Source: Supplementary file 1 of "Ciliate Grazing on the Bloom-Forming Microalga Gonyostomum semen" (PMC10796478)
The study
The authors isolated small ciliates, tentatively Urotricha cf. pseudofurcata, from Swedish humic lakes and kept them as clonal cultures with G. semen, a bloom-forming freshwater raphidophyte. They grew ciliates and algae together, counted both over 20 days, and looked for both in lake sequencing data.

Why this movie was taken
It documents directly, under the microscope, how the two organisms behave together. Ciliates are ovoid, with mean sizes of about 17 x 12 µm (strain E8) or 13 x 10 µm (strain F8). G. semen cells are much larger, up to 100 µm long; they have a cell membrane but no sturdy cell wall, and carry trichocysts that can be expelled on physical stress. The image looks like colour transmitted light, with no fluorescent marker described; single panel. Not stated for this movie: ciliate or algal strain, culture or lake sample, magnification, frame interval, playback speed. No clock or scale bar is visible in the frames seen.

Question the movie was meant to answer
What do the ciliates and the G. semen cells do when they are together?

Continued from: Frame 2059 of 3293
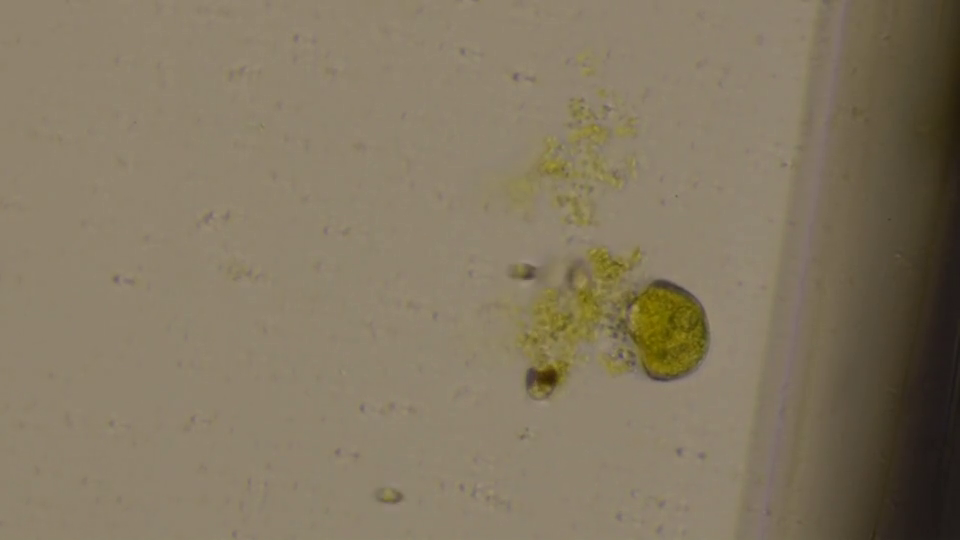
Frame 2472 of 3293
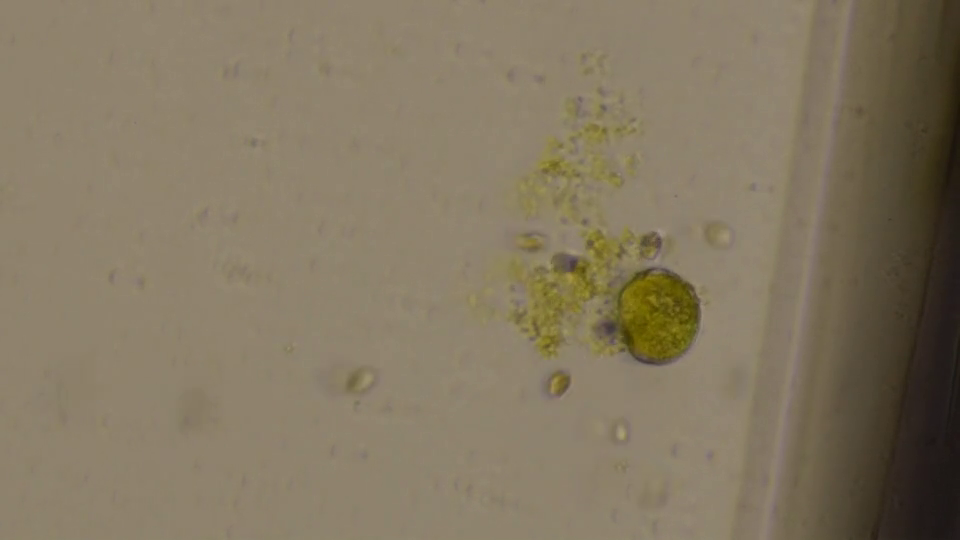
The alga completes its third seal and recovers a nearly spherical shape. The shallow indentation fills out early. A continuous dark outline runs round the whole cell, including the wound side, once the focus changes later on, so the seal may have closed well before it becomes obvious. Without a sturdy wall, a sealed cell is probably rounded by membrane and cortical tension plus internal pressure. This shows restored containment, not restored health.

Ciliates meanwhile build up at the spill. Dark-filled individuals settle in its upper clump and in the colourless grainy material beside the alga, which becomes sparser, consistent with grazing or dispersal. The long-staying brown-filled ciliate leaves midway; a free, dark, rounded cell seen later may be the same one, perhaps full.

Near the end one ciliate touches the top of the alga and a brown one comes close to the upper shoulder facing the chamber edge. Within about 6–20 frames this stretch turns uneven and fine granules fringe it. They are probably a new small leak; discharged trichocyst material or adhering debris remain possible. Another ciliate presses near the old wound without visible damage, and many earlier contacts in this interval did no harm either.

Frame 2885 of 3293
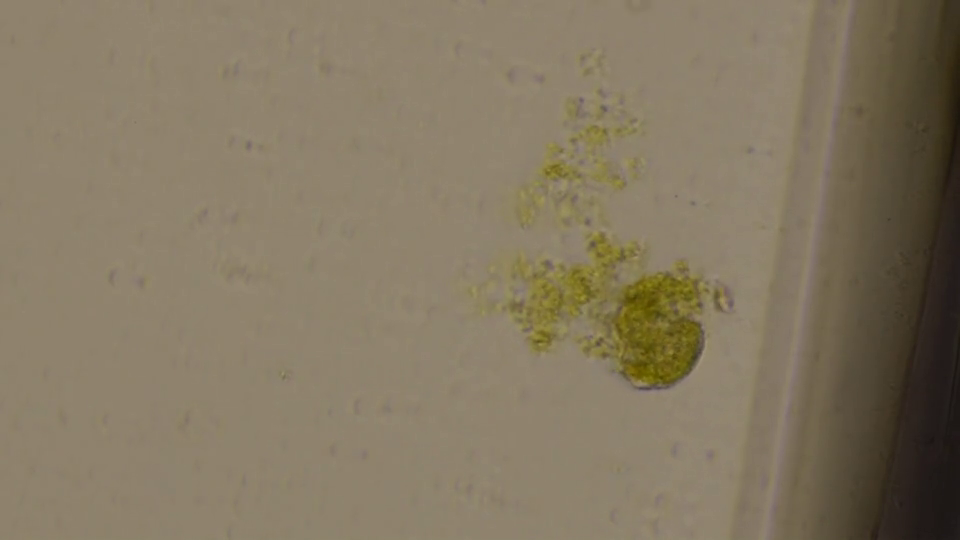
The alga now fails more completely than before, and its fourth attempt at sealing appears to break down. The upper margin opens first, where granules fringed the cell, so that fringe was probably an early leak. Chloroplasts push out there while a notch cuts in from the side facing the chamber edge and a pale band, then a thin boundary, crosses the cell. The lower part stays packed behind a dark outline, as if cytoplasm were contracting to cut off the damaged part. The boundary then fades and the side facing the old spill loses its outline too, leaving a clear margin only around the lower and chamber-edge sides. Repeated wounding has probably depleted the membrane, calcium control or energy needed for repair, though slow resealing remains possible.

Ciliates near the upper margin early on, and a pair close to the wound soon after, could have provoked or enlarged the opening. Later visits are brief, with intervals when none is near, yet the margin keeps receding, so continuous attack is unnecessary even if single visits do harm. One is at the wound edge again at the end, perhaps attracted by fresh leakage.

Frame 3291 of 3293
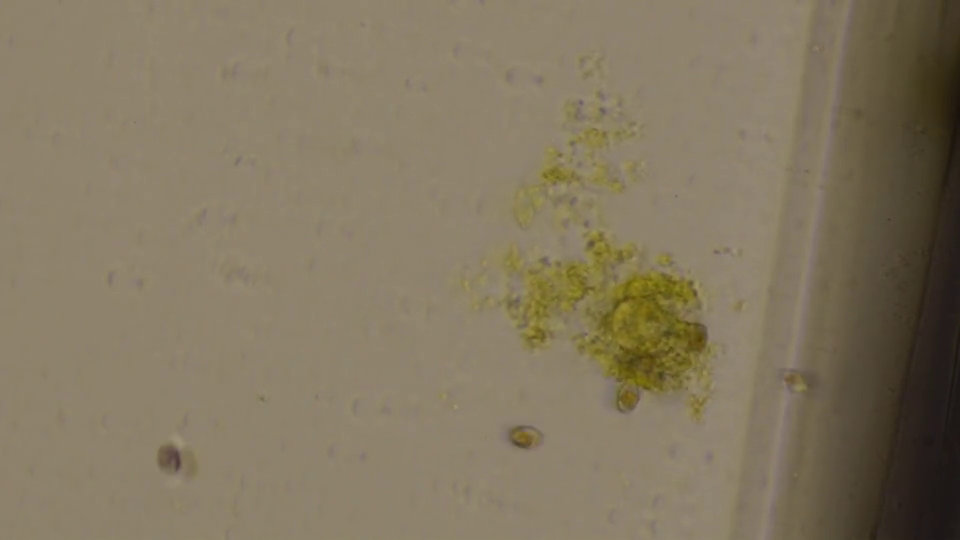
The alga now loses containment for good: its fourth seal fails and the whole cell breaks down. The dark outline first frays along the lower margin, with no ciliate visibly pressing there. The stretch facing the chamber edge holds longer. Dark ciliates touch it several times, twice shortly before the end, and it then gives way within about six frames: pale material and chloroplasts bulge out behind a thin edge, and this bleb breaks up while ciliates pass over it. No new straight front forms, unlike after the earlier ruptures, so contraction and membrane fusion have probably failed. This makes slow resealing, which I had left open, unlikely.

A rounded body stands out more as the surrounding chloroplasts spread. It is about half the former cell's width and about twice the rounded body seen inside the cell before, so it is probably a swollen nucleus with inner cytoplasm or a resealed fragment.

Both processes may act together: lysis spreads by itself from earlier damage or osmotic stress, and ciliate contact may break the last margin. Brown-filled ciliates then settle at the lower edge and beside the notch, consistent with feeding on fresh contents. The movie therefore supports group feeding on a dying alga, and contact just before failure suggests attack without proving it.

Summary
Small *Urotricha*-like ciliates gather on a large, unwalled *Gonyostomum* cell and its leaked contents, while the alga repeatedly contains its wounds until containment fails. Times are frame numbers, because the real interval is unknown.

At frame 1 one alga is whole and loose chloroplasts, probably from a burst cell, already attract food-filled ciliates. A few granules leave the alga at 265 and a clump at 445–463, each time where a ciliate had just touched. Ciliates crowd this side by 565–589. A breach at 649 spills chloroplasts and is largely closed by 940; a wider one at 1123 is resealed by 1369. The surface is continuous at 1520, opens again by 1639–1646 and is nearly sealed by 2059, with almost the same outline but about a third less light absorption; the cell is rounded by 2472. Membrane fusion and cytoplasmic contraction probably do this. By 2885 the margin is failing on several sides, the last stretch gives way at 3049, and by 3291 the chloroplasts lie loose around a rounded body. Leaked material probably attracts ciliates, whose repeated visits and contents suggest feeding.

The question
The movie answers largely, but not fully. Ciliates swim to the alga, touch it, leave and return, often several together (568, 575). They concentrate on released chloroplasts, some holding on by their narrow end for long periods with green-brown or dark contents (1411, 1646, 3291). The alga leaks, reseals several times and finally disintegrates. Group feeding on a damaged, dying alga is therefore well supported.

Attack on the living cell is supported but not proven. New openings began at or beside places a ciliate had touched within about 24 frames (before 265, 445, 649, 1123, 1639 and 2467). By comparison, an arbitrary part of the margin had been visited within such a window only about a quarter to a third of the time. Still, most contacts did no visible damage, some spots were already uneven, no mouth is seen piercing the membrane, and there is no ciliate-free control. Chamber or osmotic stress could contribute.

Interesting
1. The alga seals large wounds about three times (by 940, 1369 and 2059), at rising cost: about a tenth or less of its light absorption in each of the first two, a third in the last. This could be calcium-dependent repair that delays death from grazing; *Stentor* also closes large wounds with contraction of the cell (PMC8017755). I am fairly sure of resealing, unsure of mechanism. Test: laser-wound single cells with a membrane-impermeant dye, with and without external calcium.

2. Wounds begin where a ciliate has just touched, but widen with few ciliates nearby (after 655, 1129 and 1646). Brief attacks may start damage that then progresses by itself; ciliates could instead be sensing leaks too small to see. Confidence is moderate for the timing, low to moderate for the cause. Test: film at higher magnification, remove ciliates after the first leak, and film ciliate-free algae in identical chambers.

3. Ciliates differ in how long they stay: a brown-filled one remains at the old debris from before 433 to after 703 while paler ones come and go. Feeding state may set residence, though digestion or strain differences could also explain the colour. Confidence is low. Test: track starved and fed individuals around intact algae, algal lysate and medium alone.

